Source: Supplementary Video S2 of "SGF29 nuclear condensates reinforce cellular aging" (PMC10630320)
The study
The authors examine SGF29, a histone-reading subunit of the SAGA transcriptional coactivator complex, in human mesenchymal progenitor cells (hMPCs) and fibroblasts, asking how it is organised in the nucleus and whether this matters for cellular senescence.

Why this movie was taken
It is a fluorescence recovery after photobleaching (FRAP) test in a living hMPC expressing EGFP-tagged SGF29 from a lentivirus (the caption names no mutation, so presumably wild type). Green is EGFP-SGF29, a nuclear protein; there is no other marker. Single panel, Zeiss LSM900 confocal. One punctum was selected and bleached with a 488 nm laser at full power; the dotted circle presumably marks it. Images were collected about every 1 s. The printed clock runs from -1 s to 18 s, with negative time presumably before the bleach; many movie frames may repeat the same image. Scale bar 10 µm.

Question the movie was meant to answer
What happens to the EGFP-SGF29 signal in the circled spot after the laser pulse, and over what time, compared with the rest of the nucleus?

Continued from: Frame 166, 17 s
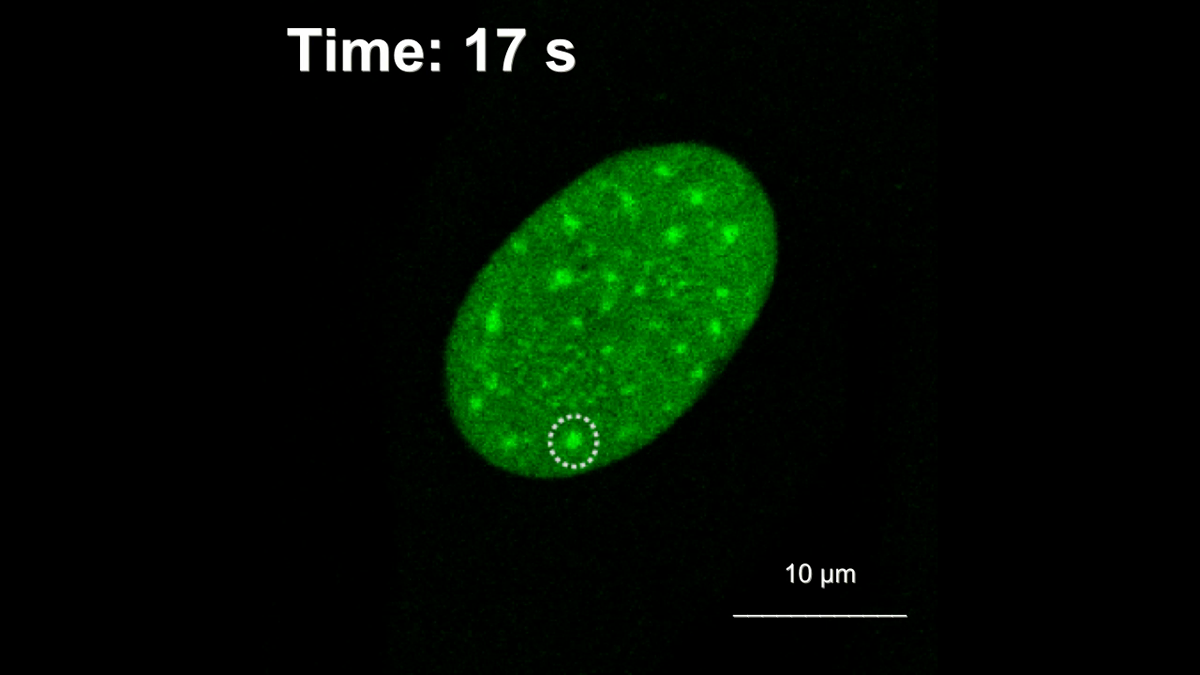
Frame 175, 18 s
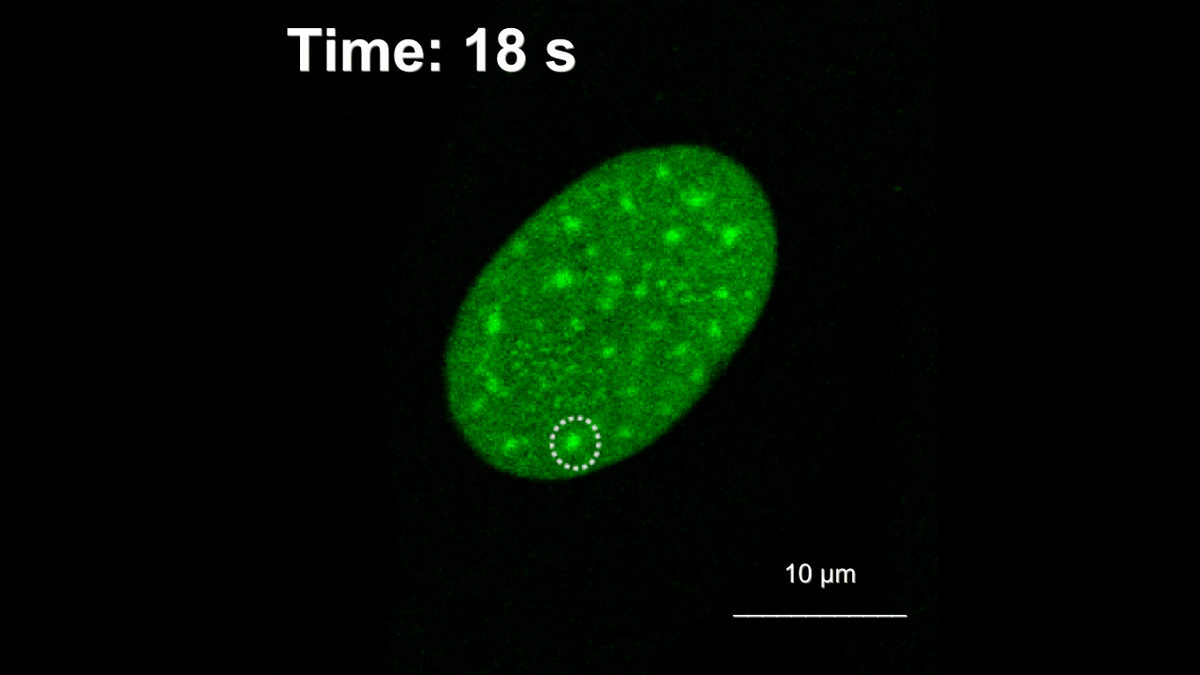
The circled punctum ends the recording with about 91% of its pre-pulse SGF29 signal relative to the far end, and no clear net gain in the one new image of this interval. Roughly three quarters of the recovery came by 7 s and the rest more slowly, levelling from about 13 s. The nucleoplasm beside the punctum is now within a few percent of the far end, and the punctum is again at least as enriched over it as could be measured before the pulse. Nearly all of its SGF29 therefore probably exchanges within seconds, with no immobile fraction evident; the saturated starting image leaves room for a small one. EGFP-SGF29 in U2OS nucleoplasm likewise recovered in about ten seconds without a detectable immobile fraction (PMC5599802).

Both short-lived binding to chromatin or partners and a dynamic condensate would behave this way, and FRAP of a whole structure cannot separate them (PMC9758202); a wholly stable aggregate would not. The larger puncta and the fine specks keep their places to the end, so these are lasting structures through which SGF29 passes.

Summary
SGF29 in this hMPC nucleus occupies a diffuse nucleoplasmic pool and a few dozen puncta, and at least the bleached punctum continually exchanges molecules with that pool. The pulse (first image under the -1 s label, then 0 s) cut the circled signal to about 28% of its earlier level, relative to the far end, and left a graded shadow several micrometres wide. Unbleached SGF29 then concentrated again at the same place: about 44% at 1 s, 56% at 2 s, 70% at 4 s, 75% at 7 s and 89 to 93% from 13 s on. The nearby nucleoplasm refilled with the same time course (time constant near 6 s for both) and was still about a fifth darker than the far end at 9 s. The punctum therefore stayed about 1.8 times brighter than its surroundings throughout, so exchange between the two is probably fast and delivery across the depleted nucleus sets the pace. The larger puncta kept their relative positions to within 0.1 µm, so the structure outlasted most of the SGF29 it held. The 8 s image repeats the 6 s one, and the 0 s image may be out of order.

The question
The movie largely answers this for one punctum. After the pulse, the circled SGF29 signal falls to a faint remnant, is clearly rising by 1 s, is halfway back at about 4 s and levels at roughly 90% of its starting value from about 13 s. Distant puncta stay bright or fade by a few percent, so the recovery is local exchange. The shortfall does not require immobile protein, because the pulse removed about 8% of the nuclear signal in this section and mixing was unfinished. The exact mobile fraction is not settled, since the starting spot was saturated. The half-time mainly reports delivery, not residence in the punctum. Fast exchange fits a condensate or transient binding, and whole-structure FRAP cannot tell these apart (PMC9758202), so the movie does not prove phase separation.

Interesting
First, the bleached shadow outlasts 9 s, whereas free EGFP, at 31 µm²/s in U2OS cells (PMC5599802), would even out in about two. Diffuse SGF29 is thus slowed, probably by SAGA or ATAC assembly and transient chromatin binding; that study found a slow SGF29 population that shrank when the Tudor domains were deleted. I am confident of the slowness, less of its cause. FRAP of the diffuse pool with a Tudor-domain mutant in these cells would test it.

Second, the punctum refills in step with its surroundings, which suggests that its SGF29 stays only about a second or less at a time while a lasting scaffold holds the place. I am moderately sure, because the images are a second apart. Half-bleaching a larger punctum with faster imaging, and co-imaging speckle, chromatin and SAGA markers with SGF29 tagged at its own gene, would show how and where it is held.

Third, fine SGF29 specks fill two interior patches, and averaged early and late images show the same specks in the same places, so they are lasting rather than short-lived clusters. A similar granular patch persists for tens of minutes in another hMPC nucleus of this study (Supplementary Video S1). The patches may be nucleoli, but that is a guess; a nucleolar marker would settle it.

